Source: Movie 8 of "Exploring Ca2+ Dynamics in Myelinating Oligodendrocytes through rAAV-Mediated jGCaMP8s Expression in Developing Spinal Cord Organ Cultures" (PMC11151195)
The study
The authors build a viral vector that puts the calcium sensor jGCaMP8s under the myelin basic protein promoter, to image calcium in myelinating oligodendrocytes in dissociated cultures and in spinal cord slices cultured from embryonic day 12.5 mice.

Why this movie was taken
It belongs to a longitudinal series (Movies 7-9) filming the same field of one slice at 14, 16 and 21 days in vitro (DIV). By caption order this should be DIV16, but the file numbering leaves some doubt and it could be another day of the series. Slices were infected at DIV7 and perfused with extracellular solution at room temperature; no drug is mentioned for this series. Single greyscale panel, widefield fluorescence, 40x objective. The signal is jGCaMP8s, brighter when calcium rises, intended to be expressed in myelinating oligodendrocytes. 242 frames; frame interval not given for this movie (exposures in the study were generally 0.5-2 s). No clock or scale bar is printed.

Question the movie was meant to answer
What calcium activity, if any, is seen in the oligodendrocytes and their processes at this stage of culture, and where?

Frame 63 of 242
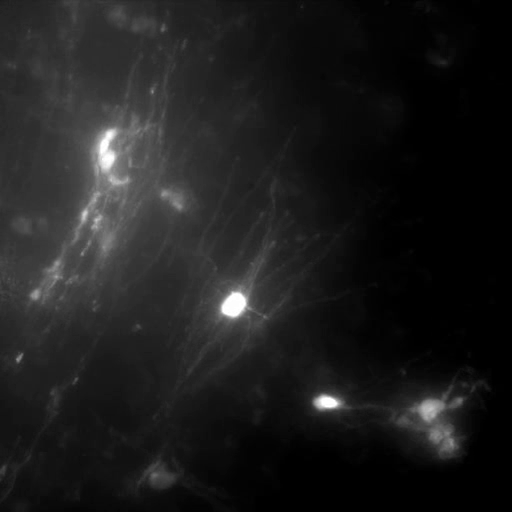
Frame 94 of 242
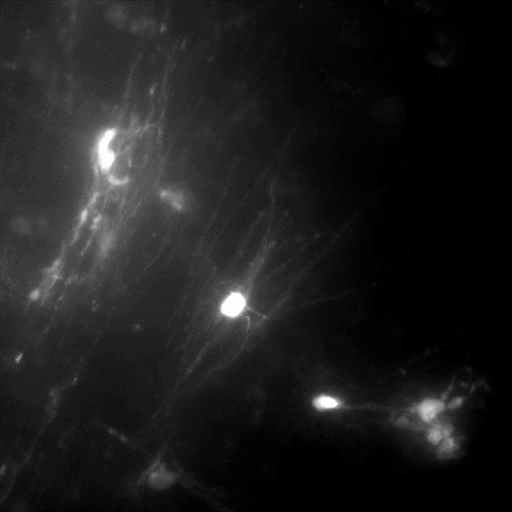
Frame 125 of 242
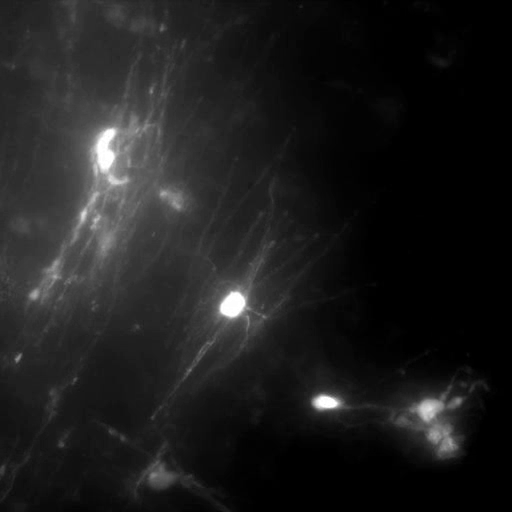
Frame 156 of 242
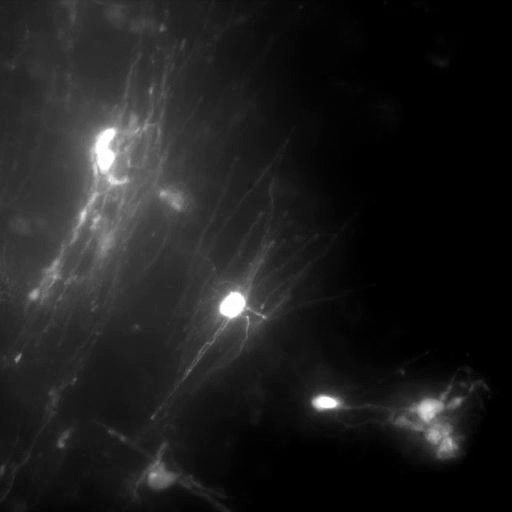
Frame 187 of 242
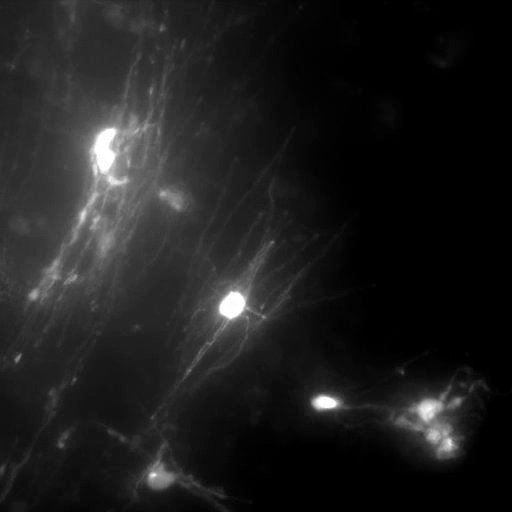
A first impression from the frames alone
A sheath signal starts mid-sheath and reaches the soma link about 50 frames later. The middle of the sheath brightens first, the signal spreads both ways in about ten frames, and the connecting bridge switches on only near frame 155. This suggests the sheath can raise and hold calcium without the soma and that the bridge is a bottleneck or has its own trigger. Local sheath signals are known from other work; the long delay before a separate step in the bridge is the unusual part. The soma is clipped, so its part is unknown.

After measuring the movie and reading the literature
Myelin sheath and its stalk brighten in separate steps
In one cell, a calcium signal starts in the middle of a myelin sheath and spreads both ways, weakening in the stalk that leads to the cell body, and about 40 frames later that stalk brightens again on its own while the sheath does not change.

What is missing comes first. There is no reference dye, the soma is clipped, the movie is compressed and nothing records the axon, so what triggers either event is untested. Everything concerns one cell, filmed on three days.

The first half of the observation stands for the one event examined. The sheath brightens in its middle at frame 102 (half-rise), reaches its far tip at about 114 and the kink joining it to its stalk at about 110, and stays near plateau for about 100 frames.

The second half needs rewriting. The stalk is not silent until 155. The first wave enters it at about 112-114 and shrinks from +17 grey levels at the kink to about +3 to +4 near the cell body, flank-corrected. A short flash follows at 147, then a lasting step at 154-157 of about +14 to +16 along the whole proximal stalk, which fades at the kink. The neighbouring sheath does not rise. So the late step is not the stalk's first response to the sheath signal.

I first read the step as coming from the soma. A further test weakened that. The corrected step is flat along the stalk, only the rim sector facing the stalk jumps, and the soma-edge lead of one or two frames is finer than the roughly four-frame coding rhythm. Frame 153 is also a large coded change. A stalk-local event is now the better reading, with a soma start at about 30%. Three other places, including the lower cell, rise during the same frames, so a shared drive may contribute. A slow trigger from the sheath is not excluded either, at about 25%.

Repeats are mixed. The sheath precedes the soma-ward end in 4 of 8 traced processes. Two of 8 start mid-sheath and spread both ways. In Movie 8 itself a stub starts at its soma end (136-143, then 164-166 farther out) and another process is mixed. A late step limited to the proximal part appears in one of two other movies (7B at about 170, not 9B).

The paper shows this cell and this sheath in Fig. 4K and plots staggered process traces without places; its text does not describe where events begin or travel. Extended Data Fig. 4-2 was not available. The nearest paper I opened, PMC7438061, reports branch-confined transients without soma signals. What is left as new is a single two-step example at the sheath-stalk boundary, a new case of a known kind and of modest interest.

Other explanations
(a) Delayed bottleneck: wave 1, weakened in the stalk, triggers a regenerative second stage there about 40 frames later. Against: sheath flat at the time, a separate flash at 147 that fell back. For: wave 1 does weaken in the stalk, so a slow trigger is not excluded. About 25%. (b) Shared drive (network activity, light or stress): lower cell, left cell and right cluster rise over frames 152-166, and saturated pixels climb 71 to 862 over the movie. These rises are slower than the stalk step. About 35% as a contributor to the second step's timing. (c) Soma-led event: see above, about 30%. (d) Codec refresh at 153 sharpening a slower rise: about 15% for sharpness, about 3% for the rise itself. (e) Focus or drift: about 3% (drift 0.4 px; neighbouring sheath flat). (f) Stalk and sheath from different cells or depths: continuous at the kink but one widefield plane; about 10%. Percentages overlap since contributors can combine.

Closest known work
Nearest paper opened: PMC7438061 (Rui 2020, passages). Same: spontaneous calcium transients confined to stretches of oligodendrocyte branches, no somatic transients. Differs: dissociated, neuron-free developing cells, no order along a sheath and its stalk in the passages read. Left as new: one example of a sheath-started signal weakening in the stalk, followed by a separate stalk rise that the sheath does not follow. PMC10767123 (Iyer 2024, passages): process events outnumber soma events; no order along a sheath in what I read. PMC12148935 (passages): GCaMP7s in zebrafish myelin, mGluR5; no propagation in the passages read. PMC6478117 (Krasnow 2018) and PMC5742537 (Baraban 2018) could not be opened. Battefeld 2019, remembered as describing waves along internodes, was not found (a guessed id in a check was an unrelated paper). If Battefeld shows what I remember, wave spread along sheaths is already known; this is untested.

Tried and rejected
Rejected: drift (two regions agree); accumulating or running-maximum display (half of pixels end below an earlier maximum); a whole-rim soma step at 155 (7 of 8 rim sectors +0.8 to +4.2). Withdrawn from my first version: 'step strongest on the soma side' (flat after flank correction); 'elsewhere flat' (other cells rise at the same time); 'sheath-first is a habit of this cell' (4 of 8 processes); 'soma-led step seen only here, 0 of 2' (a proximal late step exists in 7B; soma-led is unproven in both). Could not run: matching unlabelled Fig. 4K traces to this sheath; conversion to seconds or micrometres (no interval; stated 680 µm field hard to square with 40x); calcium-insensitive reference; unclipped soma; raw, uncompressed frames.

